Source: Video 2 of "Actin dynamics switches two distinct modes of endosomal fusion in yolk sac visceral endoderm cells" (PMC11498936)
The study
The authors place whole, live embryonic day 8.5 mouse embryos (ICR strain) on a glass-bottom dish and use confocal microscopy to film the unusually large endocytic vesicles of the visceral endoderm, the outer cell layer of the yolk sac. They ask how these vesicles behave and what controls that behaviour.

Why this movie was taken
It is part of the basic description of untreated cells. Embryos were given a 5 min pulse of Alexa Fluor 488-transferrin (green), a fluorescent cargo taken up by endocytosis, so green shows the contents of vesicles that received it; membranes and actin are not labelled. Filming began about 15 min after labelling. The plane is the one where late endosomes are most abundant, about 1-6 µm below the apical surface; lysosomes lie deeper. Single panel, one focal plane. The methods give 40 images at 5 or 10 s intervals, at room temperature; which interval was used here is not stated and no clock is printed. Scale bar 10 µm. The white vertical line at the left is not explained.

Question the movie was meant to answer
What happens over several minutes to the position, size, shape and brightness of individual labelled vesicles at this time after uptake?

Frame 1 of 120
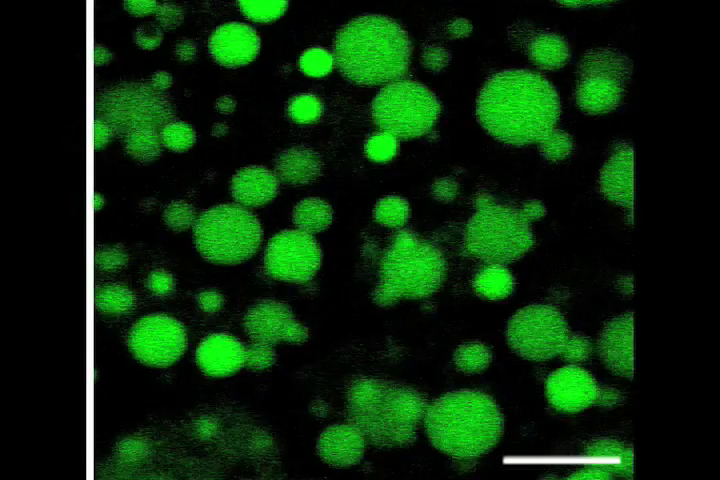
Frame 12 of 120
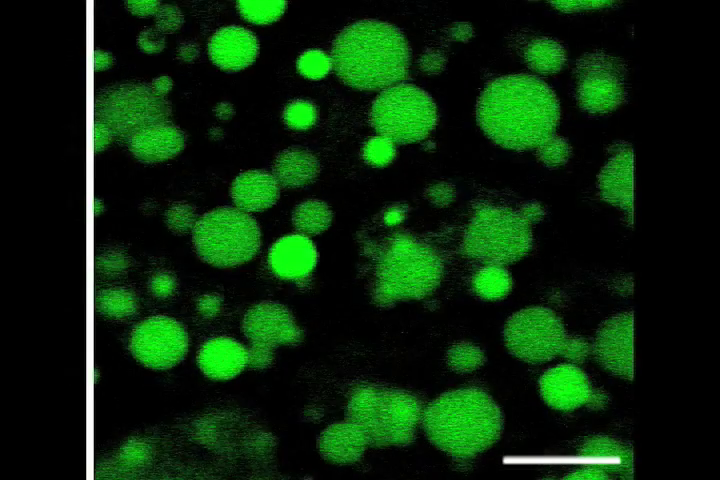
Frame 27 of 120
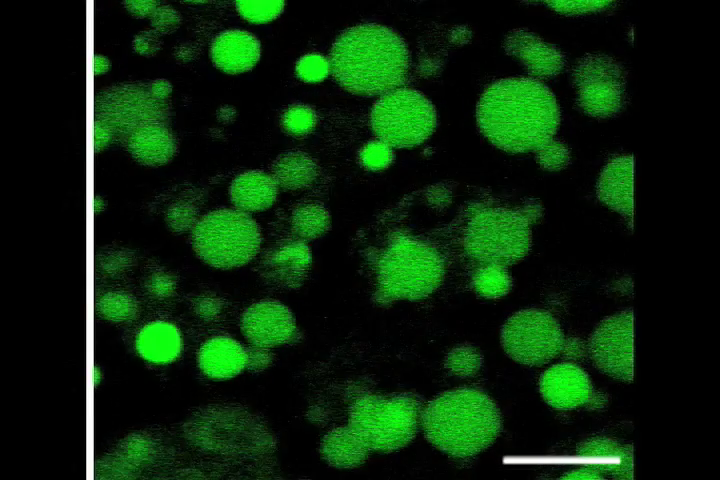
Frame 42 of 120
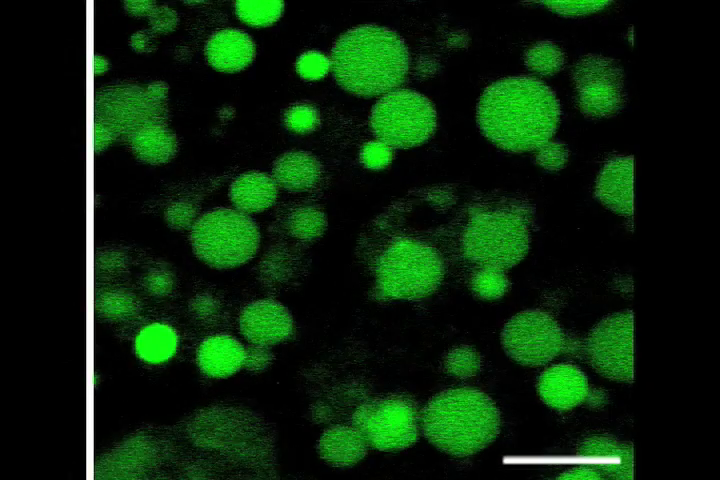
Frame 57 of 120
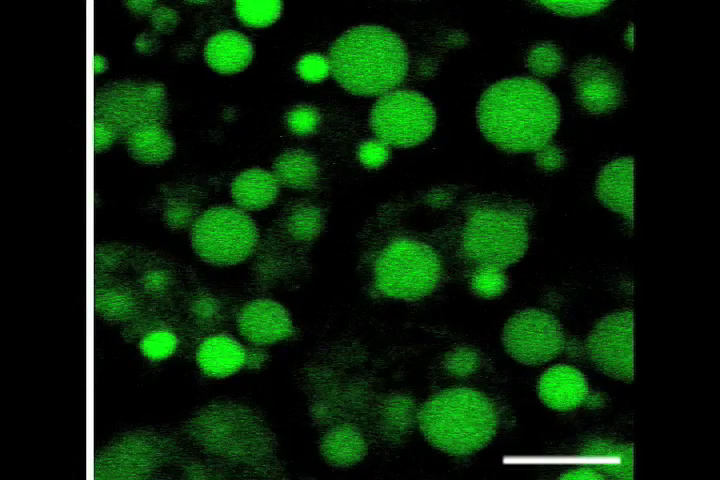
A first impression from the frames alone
Condensation looks stepwise: endosomes shrink, pause at a compact size, then shrink again as cargo leaves. Seen: three endosomes follow a similar course at different times. The central-left one contracts by about frame 10, holds until about 17, then shrinks again and is a remnant by 27. The first lower-left one contracts by about 27, changes little until about 47-50, then shrinks and collapses by about 60-63. The second contracts from 70 to 80-87, holds until about 107, then shrinks to about 2.6 µm. By the earlier estimates, the first step mostly retains cargo and the second loses it. Inference: water export with cargo retained may be separate from a later step in which a route to an acceptor opens, and the pause may be a checkpoint such as docking, membrane removal or limiting crowding of the cargo. A plain osmotic leak would give one smooth decay. The bright pixels are saturated, so content during the pause is uncertain.

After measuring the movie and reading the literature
Some endosomes shrink, hold, then empty
In one untreated mouse yolk sac film, two of three chosen endosomes lost about a third of their apparent volume within 30 seconds, held nearly steady for one to two minutes and then shrank again, and indirect estimates suggest most of their cargo left only in the last step.

Large endosomes in yolk sac visceral endoderm empty into deeper lysosomes. The source paper calls this gradual shrinkage through a narrow pore. The first reader saw three endosomes shrink in steps. The decisive tests (a pore or membrane marker, 3D volume, unsaturated cargo, channel or fusion blocks) cannot be run on these files, so mechanism stays open.

The film holds 40 images, each repeated three times, probably 10 s apart. Two of the three named endosomes shrink, hold and shrink again. The first lower-left one drops to 67% of its apparent volume in 30 s, drifts to 53% over 80 s, then falls to 16%. The second drops to 71% in 30 s, barely changes for about 110 s and is falling again in the last three images. Segmented courses fit these better than a line or exponential, and four contour levels agree. The central-left endosome slows but never pauses, and a small central one disappears without a pause.

Cargo is harder. The interiors are saturated, so I estimated concentration from the unsaturated outer edge. In all three endosomes estimated cargo stays near its starting amount through the first contraction and falls in the last. The error is about a third. Simulation shows the method separates full from half cargo, and that sinking out of the plane would dim a vesicle, not brighten it. Haze beside the first lower-left endosome stalls during its hold and climbs during its second contraction, but haze around the other two does not stall.

Other evidence cuts against a general two-step rule. Under jasplakinolide, 14 of 15 traces contract fast and then slow, but no clear second contraction follows, and only 2 of 6 estimated vesicles keep at least 85% of their cargo as they first contract. In the paper's two-colour example, dextran enters from about the onset of shrinkage and diameter falls almost steadily. A restrictive pore open from the start therefore remains a strong rival.

The paper already plots brightening before loss in one endosome, and macrophage macropinosomes are known to concentrate cargo as they shrink, over about ten minutes and dependent on sodium and chloride. What is left as new is the hold between two contractions, seen in two endosomes of one embryo in one focal plane. A docking or crowding checkpoint is speculation. Unsaturated 3D filming with a lysosomal dextran would show whether the pore opens before the first or the second contraction.

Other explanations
1. A narrow pore opens at onset (the paper's bridge fusion), passing water and small solutes faster than transferrin. ~35%, overlapping with the best explanation in outcome but not in order. For: dextran from onset, small early haze rise near B, cargo loss in the first contraction in 4 of 6 drug-treated vesicles. Against: near-complete cargo in A-C.
2. Single smooth drain. ~10% for B and C: segmented fits do better. For A and E a continuous drain is adequate.
3. Sinking or geometry. ~5% for the first step: a sinking sphere reads dimmer, I .61-.79, while vesicles brighten. ~25% as part of the second step: a vesicle drawn into a deep lysosome leaves the plane.
4. Saturation or threshold artefact making the hold. ~10%: four contour levels agree.
5. Reduced quenching rather than concentration. ~15%: cannot cause shrinkage but could inflate cargo; not testable here.
6. Neighbour interference in C: small bright bodies beside it may distort the late trace. ~20% for C's second step.

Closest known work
PMC9203271 (opened, passages) is nearest for cargo-concentrating shrinkage: macrophage macropinosomes shrink to about 20% volume while 70 kDa dextran concentrates, needing luminal Na+ and Cl-. Differs: ~10 min, one frame per minute, no abrupt step, hold or second emptying described in the passages read.
PMC11498936 (opened; source): same vesicles; shrinkage, transient brightening and loss as bridge fusion; no pause.
PMC8186482 (abstract opening only): tethering and pore formation between late endocytic organelles in HeLa cells.
PMC9630563 (abstract only): review of ion channels in macropinosome resolution.
Roberts 1999 and Kawamura 2012: known only through the source paper.
Left as new: the hold between two contractions, in 2 endosomes.

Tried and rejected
Interior brightness as a cargo measure in untreated vesicles (saturated within one or two images). Automatic selection found 6 shrinkers in the main movie, including two slow dimmers and a merging lysosome-like body, not counted, and missed B, which was tracked from a manual seed. Haze around A and C does not support the reading; neighbours contaminate it, but the same could be true of B. C's late-onset neighbour starts too late to test a hold. Edge estimates for (573,125) in video 7 run to impossible concentrations at small radius. One video 7 trace, (210,435), shows no fast-slow course in its fit window. My first version said about 16 video 7 traces; the recount is 14 of 15. Keyword search of the supplement returned nothing.

